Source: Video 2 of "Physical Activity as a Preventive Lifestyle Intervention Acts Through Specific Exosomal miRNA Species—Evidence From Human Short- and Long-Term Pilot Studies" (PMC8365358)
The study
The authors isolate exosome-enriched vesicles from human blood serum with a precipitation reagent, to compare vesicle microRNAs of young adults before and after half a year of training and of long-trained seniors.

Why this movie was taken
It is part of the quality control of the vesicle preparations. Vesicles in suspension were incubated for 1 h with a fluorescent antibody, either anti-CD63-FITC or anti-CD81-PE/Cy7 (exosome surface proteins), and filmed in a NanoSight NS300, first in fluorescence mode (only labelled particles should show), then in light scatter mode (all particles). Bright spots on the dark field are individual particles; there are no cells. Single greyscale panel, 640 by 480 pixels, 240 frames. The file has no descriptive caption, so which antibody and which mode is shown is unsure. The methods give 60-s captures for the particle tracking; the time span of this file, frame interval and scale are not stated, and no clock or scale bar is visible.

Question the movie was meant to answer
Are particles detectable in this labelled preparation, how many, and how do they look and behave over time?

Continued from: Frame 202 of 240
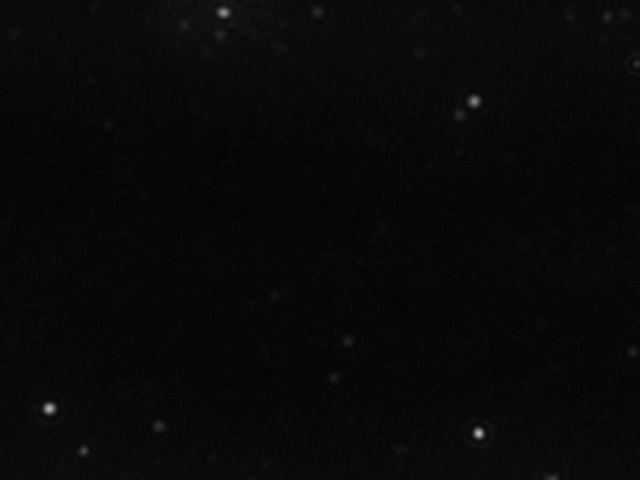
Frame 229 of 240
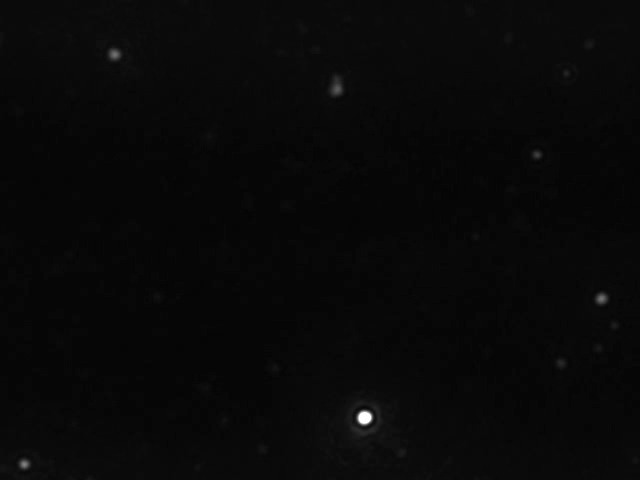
The weak particle and the upper scatterer now travel as a close pair, but their spacing argues against a rigid link. They drift together for about a fifth of the field, the weak partner passing from below to above its neighbour. Their images sometimes merge, sometimes form a pear shape and sometimes resolve as two spots, so the spacing varies several-fold. A single irregular aggregate turning in the laser should keep a bounded, spot-sized outline. Their relative steps are about as large as those of other, separating neighbours, so chance co-drift at different depths is the likelier reading, though a loose tether remains possible. Tracking would merge them at times and overestimate size.

The lower ringed particle keeps flickering: it stays saturated at first, drops, spikes and fades to a dull spot, then saturates again, with single-frame collapses and recoveries. Its ring returns at a similar radius without evidence of growth, and other particles do not surge with it. A particle that diffuses as fast as this one should probably turn many times within one exposure and average out, so tumbling is less secure here than for the slow, very bright one seen earlier.

Shared drift keeps renewing the suspension: the bright particle at the lower downstream side exits, and a mid-bright one enters upstream. The glow near the upper edge fades, probably as its off-field source moves away.

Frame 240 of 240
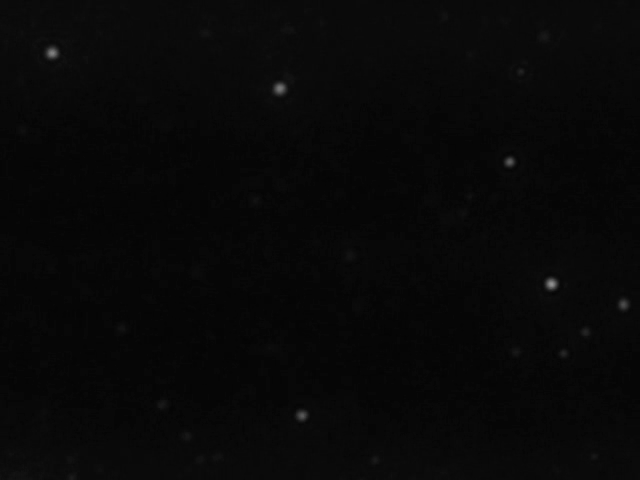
The weak partner and the upper scatterer still drift together without behaving as one body. The partner swings from above to the trailing, upstream side, resolves as a separate spot as the spacing about doubles, then draws back until the images merge and rises again. At its widest the gap exceeds two spot widths, probably more than a micrometre, which is long for a protein bridge between vesicles. Two unbound particles sharing the flow fit better, though a long strand of serum material is not excluded.

The lower ringed particle drops to a dull spot, is mostly saturated for several frames, then ends dull and ringless. Near the upstream edge a neighbour brightens during the first drop, so a change in the particle itself or its depth still explains this better than a laser change.

Flow and diffusion persist to the end: tracked particles advance by unequal amounts, the slowest less than half as far as the fastest; one leaves downstream and another enters upstream. Overall, this preparation holds about twenty detectable, mostly dispersed particles at a time, falling to about fourteen in this last stretch. Their flicker and fringes favour scatter mode, though laser leakage in fluorescence mode could look similar, and they cannot show which particles carry CD63 or CD81.

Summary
Serum particles sit dispersed in suspension, where a steady shared flow carries them while each diffuses independently. If they are exosomes, they are membrane vesicles released from cells carrying microRNA, with CD63 and CD81 exposed for antibody binding; the movie does not itself show this identity. About twenty are detectable at frame 27, two far brighter than the rest. The brightest repeatedly flares and fades between frames 40 and 121 (rippled halo at 56, compact core by 71). It also wanders about four to five times more slowly than dim particles, so it is probably a large, irregular aggregate tumbling in the laser, although depth and local illumination may contribute. Two weak particles overlap at frame 71 and are apart by 81, so lasting binding is unlikely. Between frames 121 and 148 the brightest drifts out downstream, the upstream-corner scatterer crosses the upper edge, and another pair merges in the image for about two frames and separates. Newcomers keep replacing departures, and particles also fade in and out, probably by changing depth. From about frame 175 a lower ringed particle flickers strongly, and from about frame 202 an upper scatterer travels with a weak partner at varying spacing. At frame 240 the particles, now fewer, remain mostly separate, without strong flares.

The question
The movie answers it partly. Particles are clearly detectable: roughly twenty at a time (usually 14 to 24 with one fixed criterion), falling to about fourteen near the end, mostly separate and with a wide brightness range (frames 27, 121, 240). They drift with unequal individual steps, flicker, and enter or leave the field. The count is approximate, because glare can hide weak particles (frames 49–50, 56) and overlap can merge two (frames 71, 131–132). Concentration and absolute size cannot be derived without scale, frame interval and sampled volume. Rippled halos favour scatter mode, but all the study's supplied movies show them, and laser light leaking past a filter could produce them too, so the mode and antibody remain unknown. Two of the other supplied files are identical, which leaves no clear matched comparison. The movie therefore does not show how many particles carry CD63 or CD81, or whether they are exosomes.

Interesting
1. A few particles flicker strongly and reversibly (frames 40–121, 175–240). The brightest also diffuses unusually slowly and once looks oval (frame 102), so it could be a vesicle clump, lipoprotein cluster or protein aggregate carried over by precipitation; precipitated human serum does retain lipoproteins (PMC6978318), and scatter brightness alone does not separate these from vesicles (PMC10366660). I am fairly confident that this one is large, but not of its composition. The later flickering particle diffuses as fast as dim ones, so its flicker is unexplained. Electron microscopy, apolipoprotein B staining, and comparison with size-exclusion or density-purified samples could test this.

2. One weak particle stays near a stronger one while their spacing changes (frames 202–240). Their relative steps match those of unbound neighbours, and at the widest they stand more than two spot widths apart, so chance co-drift is likelier than a protein tether. Confidence in binding is low. Stopped-flow tracking, dilution and cryo-electron microscopy could distinguish these.

3. Brightness is a poor guide to size here: several bright, ringed particles wander as widely as dim ones, and only the very brightest is clearly slower. Refractive index, depth in the beam or, if this is fluorescence, antibody load could set brightness instead. Confidence is moderate, because tracks are short and flow is uneven. Long stopped-flow tracks with calibration beads, combined with two-marker labelling and detergent controls, could relate size to vesicle identity.

